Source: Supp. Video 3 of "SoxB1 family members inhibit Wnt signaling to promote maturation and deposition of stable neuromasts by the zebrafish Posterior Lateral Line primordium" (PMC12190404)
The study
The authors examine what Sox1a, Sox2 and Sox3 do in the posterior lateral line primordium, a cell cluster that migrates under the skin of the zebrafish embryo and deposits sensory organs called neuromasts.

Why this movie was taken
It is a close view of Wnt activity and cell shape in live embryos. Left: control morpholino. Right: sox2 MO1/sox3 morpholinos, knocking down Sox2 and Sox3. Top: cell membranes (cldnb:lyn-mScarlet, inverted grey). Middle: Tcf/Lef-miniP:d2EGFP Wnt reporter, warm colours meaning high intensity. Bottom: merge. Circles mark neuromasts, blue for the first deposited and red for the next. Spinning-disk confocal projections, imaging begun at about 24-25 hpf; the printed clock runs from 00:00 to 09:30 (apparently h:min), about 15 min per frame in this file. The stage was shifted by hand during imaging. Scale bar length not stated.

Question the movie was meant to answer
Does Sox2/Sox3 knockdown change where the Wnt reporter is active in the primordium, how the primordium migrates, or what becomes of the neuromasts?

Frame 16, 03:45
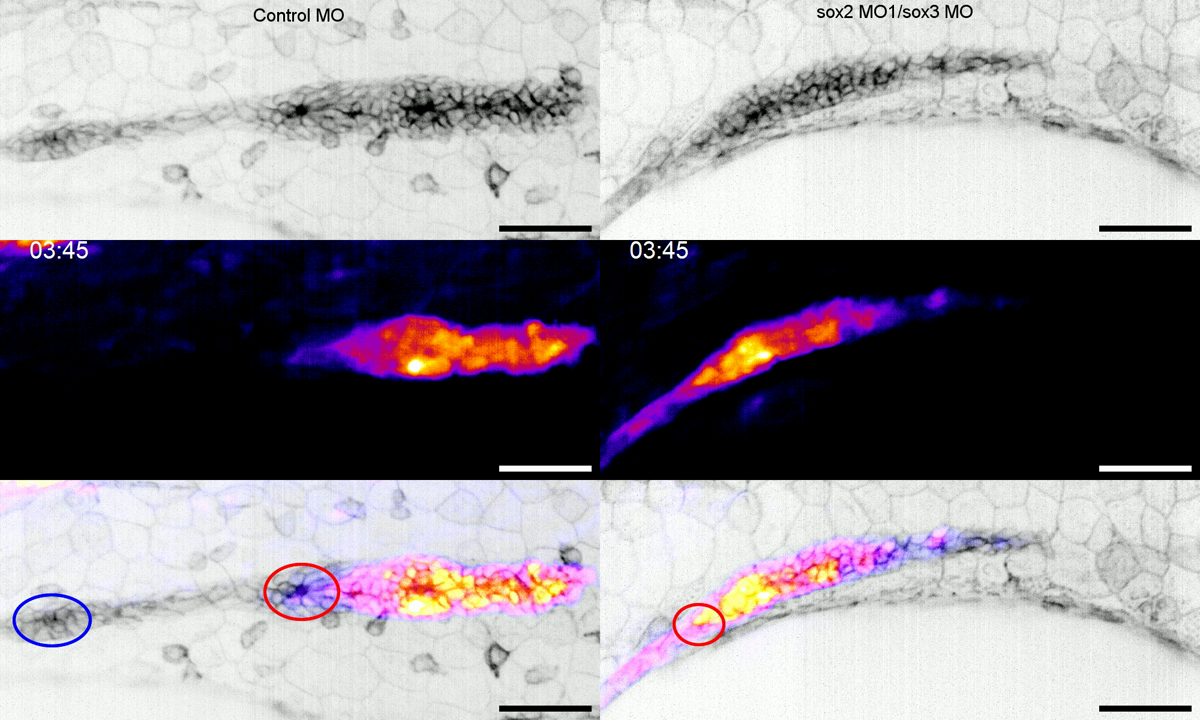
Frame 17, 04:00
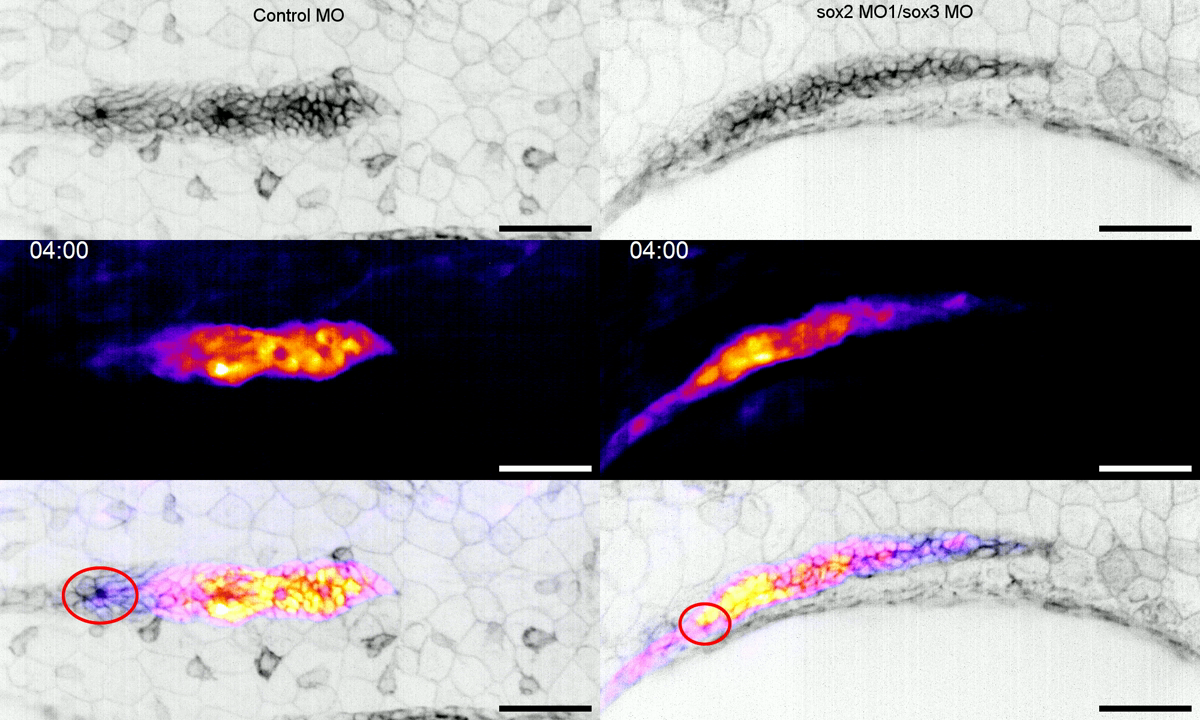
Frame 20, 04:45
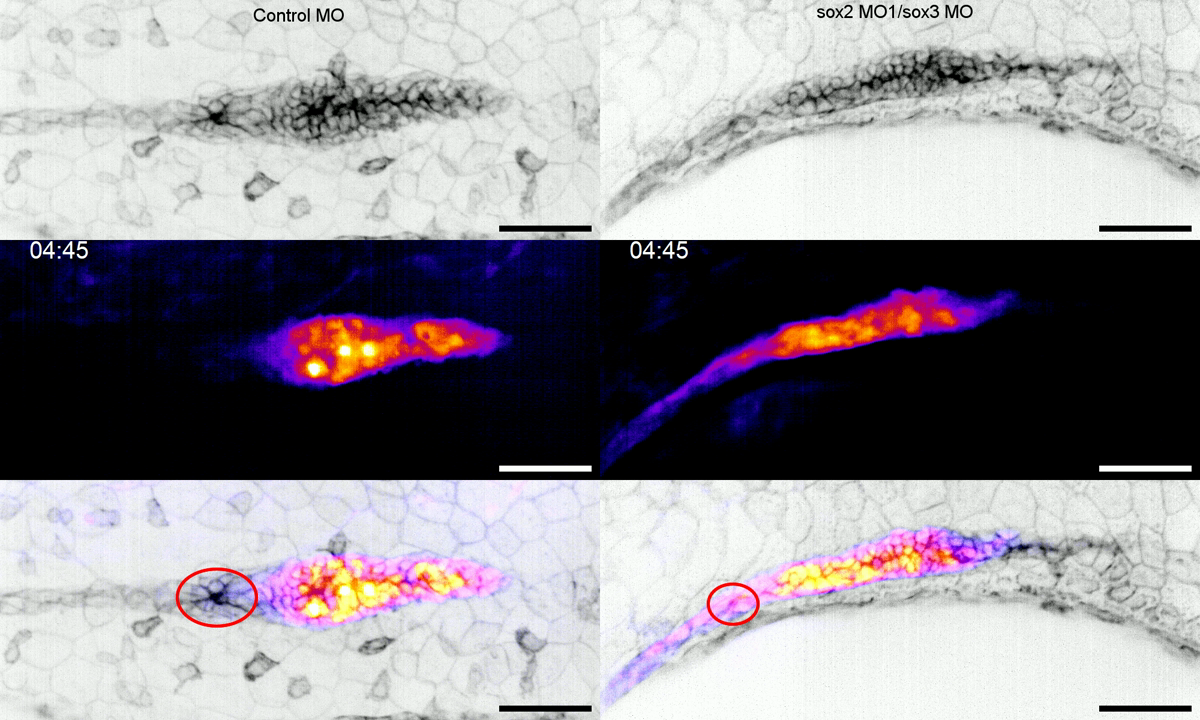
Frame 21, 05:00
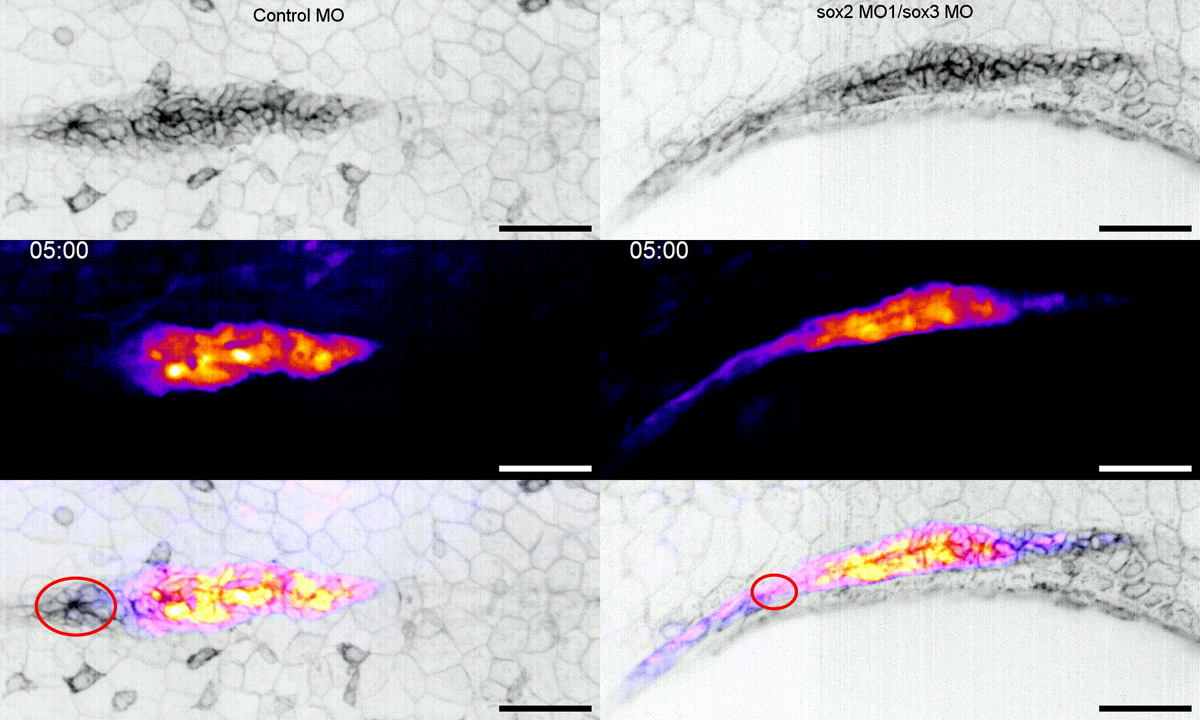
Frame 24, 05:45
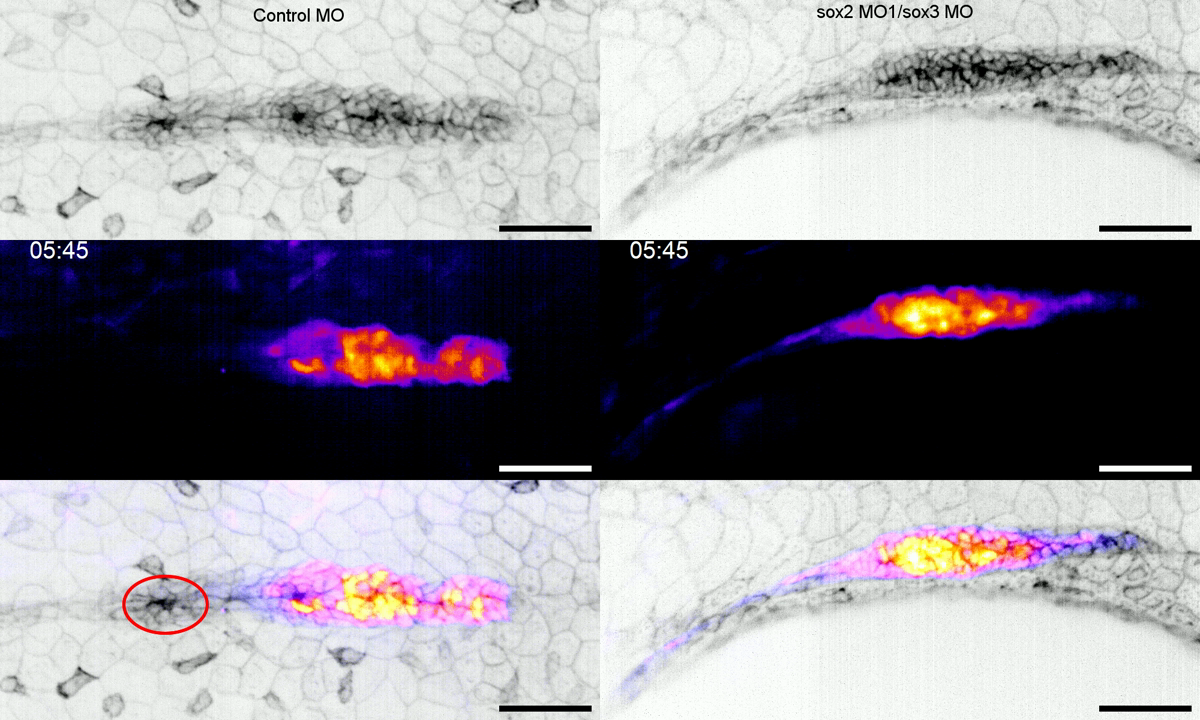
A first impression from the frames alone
Rosettes lose Wnt reporter long before they slow, and the delay differs between successive rosettes. Seen: red is nearly reporter-free at its centre by 03:45 and is carried at nearly full speed until about 05:15. The next rosette is mostly reporter-poor by 06:45 and is still carried at 09:00. Established: d2EGFP persists, so the true Wnt drop is earlier and the real delay longer. Inference: loss of Wnt output may permit deposition, but a second change, such as chemokine receptor balance, adhesion or simply the number of cells behind the leading domain, must set the moment. The longer wait of the later rosette argues against a fixed timer started by Wnt loss.

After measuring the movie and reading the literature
Fish sense-organ clusters lose Wnt signal before stopping
In one control fish embryo, 2 of 2 fully followed sense-organ clusters lost their Wnt reporter glow about 5 to 6 hours before they stopped moving, but one embryo cannot tell whether the second cluster's somewhat longer wait to stop is real.

The lateral line primordium drops sense-organ rosettes as it crawls. The first reader saw two control rosettes lose their Wnt reporter well before slowing, with a longer wait for the second, and argued against a timer started by Wnt loss. What is missing comes first: there is no second reporter embryo and no readout of receptors, adhesion or cell number, so cause and reproducibility are untested.

The order of events holds in 2 of 2 fully followed rosettes of one embryo. With display colours inverted and stage jumps removed, red-rosette reporter, relative to the Wnt domain in the same frame, reaches 0.1 at about 03:45. The next rosette reaches 0.1 at about 07:10; at 06:45 it was 0.18. Both keep moving.

The main movie ends before the second stop. Its wide companion, media-3, follows the same embryo to 16:15. Red slips to three quarters speed around 05:30, half speed at 07:30, and stops at about 09:30. The next stops at about 13:30. From 10% reporter the delay to stopping is 5.8 and 6.3 h. The first-deposited rosette, dark by eye at 00:00, still crept at 05:45.

The difference between rosettes is mixed. In the second's favour, delay to stop is longer at all four reporter thresholds (by 0.5-1.3 h), as are delay to 25% speed, distance glided (620 against 483 px) and separation from the domain. Against, the first fall to 60% or 50% speed comes sooner (2.8 against 3.8 h to half speed). Its slowing follows a stall of the whole primordium, tip speed dropping from 47 to 21 px per frame by 09:00, and it later speeds up again. Two rosettes cannot establish or reject a fixed delay.

A second step beyond Wnt loss is plausible and not new: trailing cells slow progressively with high cxcr7, and the group's model deposits Fgf-zone cells beyond a length limit. In the Sox2/3-depleted embryo, two early circled rosettes keep reporter at 0.39-0.64 of the domain, which the authors describe as transient reporter in depositing neuromasts; I did not measure their speed, and reporter later fades there too.

Limits: Standard Deviation projection and per-frame bleach correction, d2EGFP lag, 15 min steps and hand-anchored tracks. Media-2, without reporter, shows the long glide independently.

I found no measured reporter-to-arrest interval in the papers I opened; the sequence itself follows from known polarity. The useful test is many control embryos, comparing the spread of reporter-to-stop with reporter-to-separation times.

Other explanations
These overlap and are not exclusive.
1. Roughly fixed delay from Wnt loss to arrest (about 30%). For: 5.8 and 6.3 h from 10% reporter; blue at least 5.75 h. Against: stop delay is longer in the second rosette at all four thresholds, up to 1.3 h, as are delay to 25% speed, distance glided and separation. n = 2.
2. Rosette-dependent delay set by cell number or domain length, as the first reader proposed (about 40%). For: those same measures; the sister-paper model deposits cells beyond a permitted length. Against: first fall to 60% or 50% speed is earlier in the second rosette. Cell number not counted.
3. Common-mode motion: the second rosette's dip and rebound follow a stall of the whole primordium (about 50% that it shifts the measured onset). For: tip slows by 08:45 and recovers by 10:00. Against: the rosette held 37 px per frame through the first part of the stall and kept slowing (to 20) while the tip recovered to 31.
4. Display artefact from SD projection and frame-wise ratio bleach correction: about 5% as cause of the loss, since a within-frame ratio falls to 0.01-0.04 beside a bright domain, but it can move threshold times.
5. Registration or skin drift: under 5%; stopped neuromasts stay within about 20 px over the remaining frames, though they do creep back slightly.

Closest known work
Nearest: PMC1847803 (opened, passages): each deposition is a progressive slowing of about 20 trailing cells; cxcr7 highest and cxcr4b weaker in cells about to be deposited. Same: gradual slowing, candidate second event. Differs: no Wnt reporter, no delay in the passages read.
PMC12190404 (source, opened): same embryo; Wnt-low maturation before deposition, Wnt-positive morphant deposition. No timing.
PMC12190344 (opened, passages): Wnt inhibits ackr3b; primordium length scales with the Wnt domain; model Fgf-zone cells keep migrating until they exceed a permitted length. Same: Wnt-low yet carried. Differs: model, no measured delay.
PMC5393887 (opened, passages): front Wnt / rear Fgf model; deposition left for later.
PMC5235355, PMC13405218, PMC3016277: seen in search only, not opened. Aman and Piotrowski 2008 known only through citations.
Left as new: numbers for the reporter-to-arrest interval in two rosettes of one embryo.

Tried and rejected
Template matching to scale media-3 to the main movie failed (best score at the low end of the search range), so the movies were joined by frame number and clock. The red-channel kymograph of media-3 hid rosettes under the warm overlay, so rosettes were hand-anchored in registered montages and refined by centroid. The automatic trailing edge of the Wnt domain jumps between frames and was used only loosely. A matched morphant delay was not obtained: circles are intermittent and rosette speed there was not tracked. No duplicated control frames.

